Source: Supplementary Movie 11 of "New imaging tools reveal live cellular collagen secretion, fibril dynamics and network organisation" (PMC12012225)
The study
The authors tag the type I collagen chain Col1α2 with the fluorescent protein mNeonGreen (mNG-Col1α2) and film it in living cultured human cells, both inside the cell and after deposition outside it.

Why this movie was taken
It is part of testing how collagen-containing carriers relate to microtubules. Saos-2 osteosarcoma cells expressing mNG-Col1α2 were treated with colchicine, a microtubule polymerisation inhibitor (5 µM, 2 h before imaging), with SiR-tubulin added for the last 30 min. Single panel, Airyscan confocal: microtubules (SiR-tubulin) white, mNG-Col1α2 green. Yellow rings are software (TrackMate) object detections and red lines are their tracks; both are overlays, not structures. 60 frames, 412.88 ms apart (206.44 ms per channel), about 24 s in all; no clock is printed. Scale bar 10 µm.

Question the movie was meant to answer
What do the microtubules look like, and how do the collagen carriers behave, in a colchicine-treated cell?

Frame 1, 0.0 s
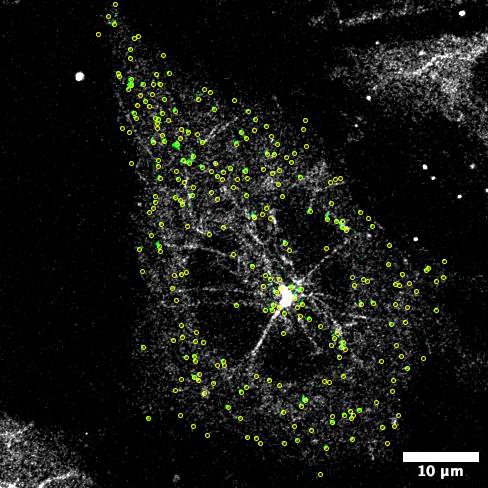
This Saos-2 bone-tumour cell makes type I collagen, which is known to fold in the ER, pass through the Golgi and leave in membrane carriers. In many cells, kinesin and dynein motors haul such carriers along microtubules radiating from the centrosome. Colchicine binds tubulin dimers and blocks their addition to microtubule ends, so dynamic microtubules are lost while stable ones can persist. The experiment asks how carriers marked by mNG-Col1α2 move once those tracks are depleted.

The cell retains a reduced aster: SiR-tubulin marks an intense focus, probably the centrosome, with only about a dozen thin, often broken arms, two of which join far from the focus in a hairpin turn. Much of the periphery holds grainy haze, perhaps short fragments or unbound dye, where the matching untreated cell is packed with filaments. That fits extensive but incomplete depolymerisation. SiR-tubulin, being taxane-based, may itself help the survivors persist. The rounded tubulin-poor areas around the focus are probably nucleus, perhaps lobed or multiple.

Collagen-positive puncta are scattered through the whole cytoplasm, out into the tapered extension, with only some near the focus; the untreated cell instead gathers most of its mNG-Col1α2 in one compact, Golgi-like mass. Microtubule loss is known to break the Golgi ribbon into separate stacks (nocodazole, PMC3605407), so many of these puncta may be Golgi mini-stacks or ER exit sites instead of free carriers. Many detection rings enclose little visible mNG-Col1α2, so their number probably overstates the carriers.

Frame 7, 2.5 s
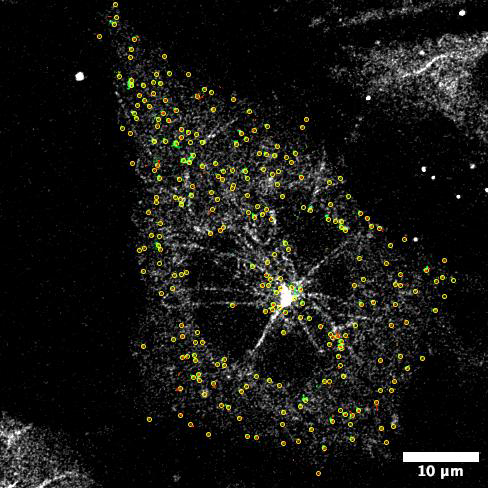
Most collagen carriers are jiggling in place rather than travelling. The brightest mNG-Col1α2 puncta, in the tapered extension, mid-cytoplasm and beside the tubulin-poor areas, stay at nearly the same positions for 2.5 s, with a typical net shift of about 0.1 µm. A motor running at about 1 µm/s, typical in other cells, would carry a punctum roughly 2.5 µm, so sustained hauling should be obvious here, though brief or faint runs could be missed. Tethering to ER or actin, or crowded cytoplasm, probably confines them; some may be ER exit sites or Golgi fragments rather than free carriers.

One exception is already creeping: a tracked object on the lower limb of the hairpin moves about 0.5 µm away from the centrosome.

The residual aster persists, its arms fading and sharpening only within frame-to-frame noise, so no shortening or growth is evident. The most conspicuous tangle of short tracks lies beside one surviving arm, where puncta are crowded enough that linking errors could add to any real motion. In the matching untreated cell, many carriers travel more than 1 µm within seconds, so the confinement here fits the loss of tracks, though that is one cell compared with one.

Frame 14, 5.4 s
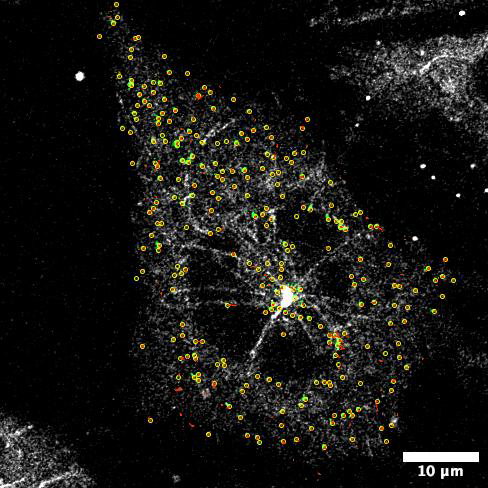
Most carriers remain confined, but two tracked objects are moving along surviving microtubules, in opposite directions. One creeps outward on the lower of the two nearly parallel arms that cross the tubulin-poor area beside the centrosome, about 0.6 µm in 2.9 s. That is roughly 0.2 µm/s, slow for a motor run. Those two arms join in a hairpin at their outer end, so they may be one bent microtubule; its polarity on this limb is then unknown, and either kinesin or dynein could be pulling. A drifting filament could do the same. Little mNG-Col1α2 is visible inside its ring, so its cargo is uncertain.

The other object, on the arm toward the upper left, sat still until about 3.7 s and then stepped roughly 0.8 µm inward within 2 s. That arm runs into the centrosome, so dynein is the likelier motor if its minus end lies there. A second detection farther out on the same arm hardly moves, so sitting on a microtubule is not enough for transport.

The brightest puncta elsewhere still hold position, while the collagen cluster in the tangle shifts a few tenths of a micrometre inward. Several tracks near the lower cell margin lost their rings, which may mean loss of focus or detection and is no evidence of secretion. The aster itself persists.

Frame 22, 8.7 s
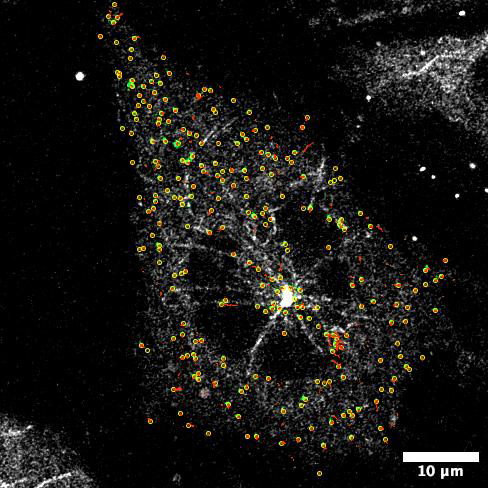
The colchicine-treated cell still moves a few objects, while most mNG-Col1α2 puncta remain confined. The object on the lower limb of the hairpin kept creeping outward, another 0.8 µm or so in 3.3 s, still between 0.2 and 0.3 µm/s. Continuing in one direction along the filament makes random diffusion less likely and favours a slow or frequently pausing motor, though filament drift remains possible and the cargo is still uncertain. The object on the arm toward the upper left pauses, ending almost where it began the interval, as if its motor had stalled or opposing motors were balanced.

A straight track of roughly 2 µm appears near the upper margin, but it probably is not one travelling carrier. Detections flicker at separate spots along its length, and outer and inner ones were already present together at about 5 s, before the track joined them; no clear microtubule lies beneath it.

The collagen in the tangle does move, slowly: its brightest mNG-Col1α2 cluster drifts a further 0.5 µm or so toward the adjacent arm and centrosome. That is too slow for an ordinary motor run and would suit drag through crowded cytoplasm or a shifting filament. The centrosomal arms, the hairpin and the curved filaments above them persist, and their brightness changes look no larger than flicker, so the remaining microtubules appear stable on this timescale.

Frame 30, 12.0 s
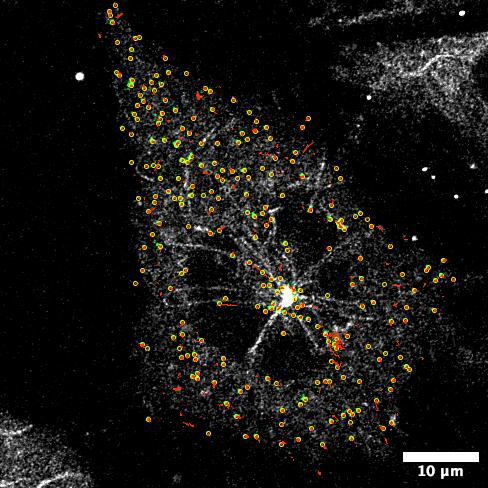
The surviving aster is unchanged in this interval, while one object on it starts a slow inward run. The object on the arm toward the upper left leaves its pause at about 9 s and moves steadily toward the centrosome, about 0.7 µm by 12.0 s. It advances in small steps in successive frames, which makes a linking error unlikely and suits a slow, loaded dynein, if the arm's minus end lies at the centrosome.

The outward-creeping object slows as the other sets off, adding only about 0.3 µm in 3.3 s, as a stalling motor or an obstructed cargo would. Its filament, the lower limb of the hairpin, stays visible and the turn at the outer end stays intact. The straight track near the upper margin gains no length, and its ring only reappears partway along it, which supports flickering detections over a run.

The arm from the centrosome toward the upper right margin is as distinct as it was earlier, so neither growth nor loss of polymer is evident. The brightest mNG-Col1α2 puncta stay confined, and the collagen cluster in the tangle holds the position it had drifted to, so having nearby microtubules does not ensure sustained movement.

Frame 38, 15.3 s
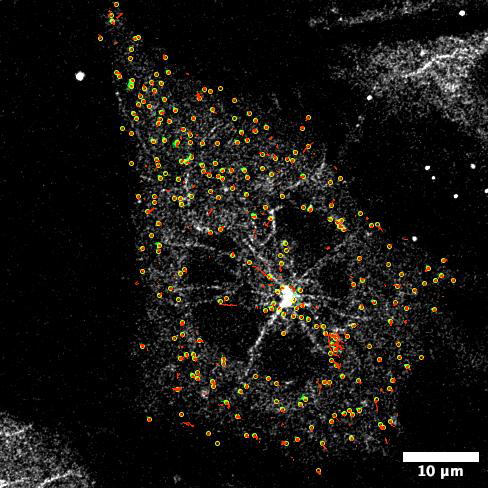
A surviving microtubule is now being bent by force: the hairpin beside the centrosome starts to collapse. From about 13 s its turn slides inward by roughly 1 µm, and from about 14 s the stretch of the lower limb nearest the centrosome leaves its straight line and bows sideways. Length lost at the outer end and a bend appearing at the inner end are what a filament sliding along itself and buckling would give. In other cells, motor forces bend microtubules by driving segments against pinned points, mainly through dynein (PMC4790857); which motor acts here is unknown. The formerly creeping object on this limb stays where it stalled, so it may be one of the pinned points, which is a guess.

The object on the arm toward the upper left completes its run, covering another 1.1 µm or so at about 0.35 µm/s and stopping at about 15 s beside a stationary detection. Over the whole movie so far it has travelled about 2.5 µm inward, the clearest dynein-like transport, though its mNG-Col1α2 signal is faint.

Just before 15 s a punctum at the inner edge of the tangle also starts toward the centrosome. Near the upper margin, a ring reappears partway along the old track without extending it. The other arms persist, and the brightest collagen puncta elsewhere remain confined.

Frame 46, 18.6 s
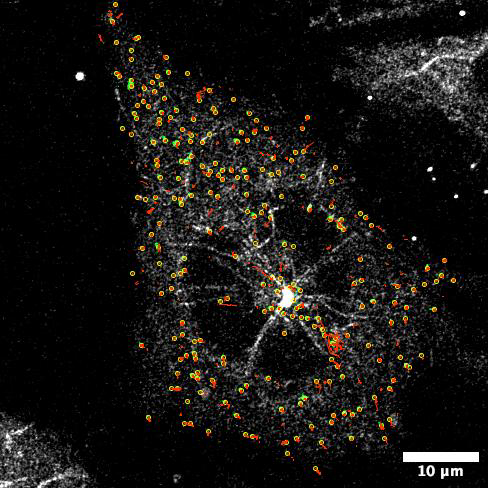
A collagen carrier now leaves the crowded pool and runs toward the centrosome. From the inner edge of the tangle, a punctum with visible mNG-Col1α2 at the start covers about 1.2 µm in the first 2 s of this interval, roughly 0.6 µm/s, then parks. Its ring advances in small steps from frame to frame, so this is probably a real run, short and dynein-like, close to a thin arm of the aster.

The hairpin keeps collapsing. Its outer turn is no longer visible, the end of the lower limb lies about 2 µm inward of the old turn, and the stretch near the centrosome has bowed out into a clear buckle. The formerly creeping object stays put on the limb, its stall now more than 6 s long, and has moved slightly sideways with the bending filament, so a cargo anchored to something else while still holding the microtubule is plausible.

The object on the arm toward the upper left stays where its run ended. Near the upper margin, a ring drops out and returns at the inner end of the same track, which adds no length and favours flickering detections over a run. Most bright mNG-Col1α2 puncta remain confined and the other arms persist, so the surviving microtubules resist disassembly over these seconds even while one is deformed.

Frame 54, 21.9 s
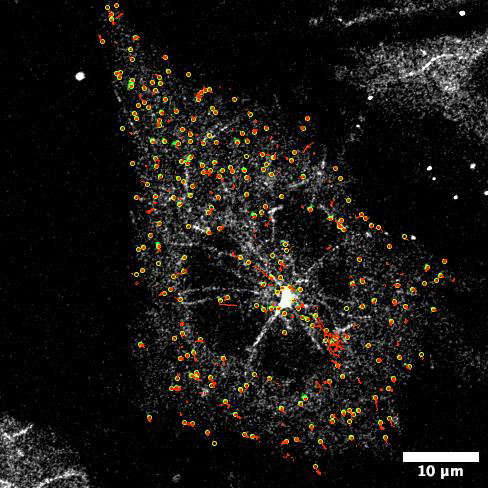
A second carrier follows the same short route from the tangle toward the centrosome, so directed transport persists there even though most collagen stays still. It covers about 1.3 µm between 18.6 and 20.6 s and meets the one parked ahead; from there one punctum with visible mNG-Col1α2 continues inward at a few tenths of a micrometre per second. Two runs along one path suggest a usable microtubule, with dynein the likelier motor if its minus end lies at the focus. Crowding makes the two identities uncertain where they meet, but the inward motion is continuous.

The formerly outward-creeping object remains stalled, now for about 10 s. It and its filament lie slightly off the old track, and the buckle between it and the centrosome has deepened, so the microtubule has bent while the object holds its place. A cargo tethered to its filament, and perhaps to another structure, fits.

Farther out on the arm toward the upper left, another object steps inward by about 0.5 µm, possibly a brief dynein-like move. The hooked filament dims along its lower curve while its top persists, consistent with slipping out of focus. The centrosomal aster remains, and the brightest mNG-Col1α2 puncta elsewhere hold position.

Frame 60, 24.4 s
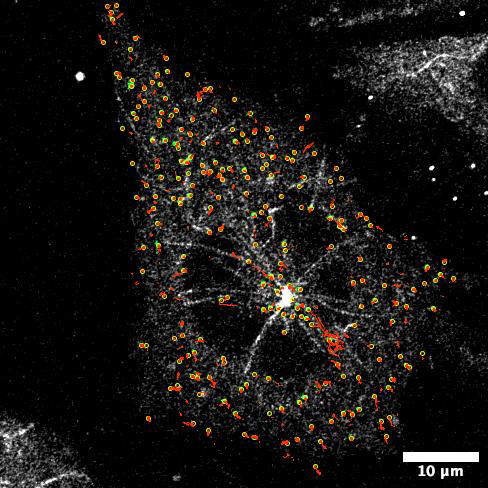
The cell ends the movie with a residual aster, mostly confined carriers and one still under way. The punctum that left the tangle continues toward the centrosome, about 1.2 µm in 2.5 s, and ends within about 4 µm of the focus. Its mNG-Col1α2 signal travels with the ring, so this is collagen moving, and its steady progress at about 0.5 µm/s suits a dynein run.

The hooked filament regains its lower curve within about two seconds, supporting the view that it slipped out of focus instead of shortening. The filament near the upper margin stays as distinct as before, and a bright mNG-Col1α2 punctum at its inner end stays put, so lying close to a microtubule again does not mean being transported.

The formerly creeping object remains stalled, now for about 12 s, on a limb that is still buckled between it and the centrosome.

Over 24 s, then, a sparse set of microtubules, most of them steady and one visibly collapsing, coexists with a few short carrier runs. In the matching untreated cell, with a dense network, long runs are common. Loss of tracks is therefore a probable reason for the confinement, though one cell of each cannot prove it.

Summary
Type I collagen is known to travel from ER through Golgi and out in membrane carriers, which motors can haul along microtubules. In this colchicine-treated Saos-2 cell, SiR-tubulin shows an intense focus, probably the centrosome, with sparse arms and some detached, curved filaments amid grainy haze (0.0 s). Most of this reduced aster persisted for 24 s without visible growth or shortening. One microtubule, or pair, forming a hairpin collapsed from about 13 s: its outer turn slid inward and the limb near the centrosome buckled (15.3 to 24.4 s).

mNG-Col1α2 was dispersed as puncta, and most stayed confined throughout. A few objects moved. One with little visible mNG-Col1α2 crept outward along the hairpin at 0.2 to 0.3 µm/s (0 to about 12 s), then stalled. One on the upper-left arm moved about 2.5 µm inward in two runs, at 3.7 to 5.4 s and 9 to 15 s. Collagen puncta left the tangle for the centrosome from about 14.5 s and again from about 18.6 s, at roughly 0.4 to 0.7 µm/s. The straight track near the upper margin was probably flickering detections. Residual microtubules therefore supported rare, short transport.

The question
The movie answers descriptively, and the matching untreated movie helps with cause. Microtubules form a sparse, still-recognisable aster, so polymer is not eliminated; the authors' caption, which says intact microtubules are no longer visible, overstates the loss in this cell. The untreated cell has a dense filament network, so this one is very probably the treated cell. Carriers mostly jiggle in place: among objects followed for at least 5 s, about 4% ranged more than 1 µm, against about 42% in the untreated cell. They are not all stationary, however. Collagen is also redistributed: about a fifth of the mNG-Col1α2 signal lies within 5 µm of its densest spot, against about half in the untreated cell, which fits the Golgi dispersal known after microtubule loss (PMC3605407). Dense detection rings often surround faint signal, so they cannot give a reliable carrier count. With one cell of each and no pre-drug view, attributing these differences to colchicine is well supported but not proven.

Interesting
First, the creeping object stalled at about 12 s, just before its hairpin slid and buckled between it and the centrosome. An anchored cargo whose motor pushes the filament, or dynein acting elsewhere against a pinned point (PMC4790857), could do this. The buckling is fairly certain; its link to the object is a guess. Faster imaging with a plus-end or motor marker, with and without dynein inhibition, would test it.

Second, collagen in the tangle drifted inward and then released carriers toward the centrosome along one path. This could be a Golgi-adjacent carrier pool still served by dynein; confidence is moderate for the motion and low for the motor. Golgi, ER-exit-site and dynein markers would separate these.

Third, some arms and curved filaments persist despite the drug, a few without visible connection to the centrosome. They may be stabilised by acetylation-associated factors or by SiR-tubulin itself. Persistence is fairly certain; its cause is not. Acetylated-tubulin staining with and without SiR-tubulin, plus z-stacks, would test this and reveal hidden connections.

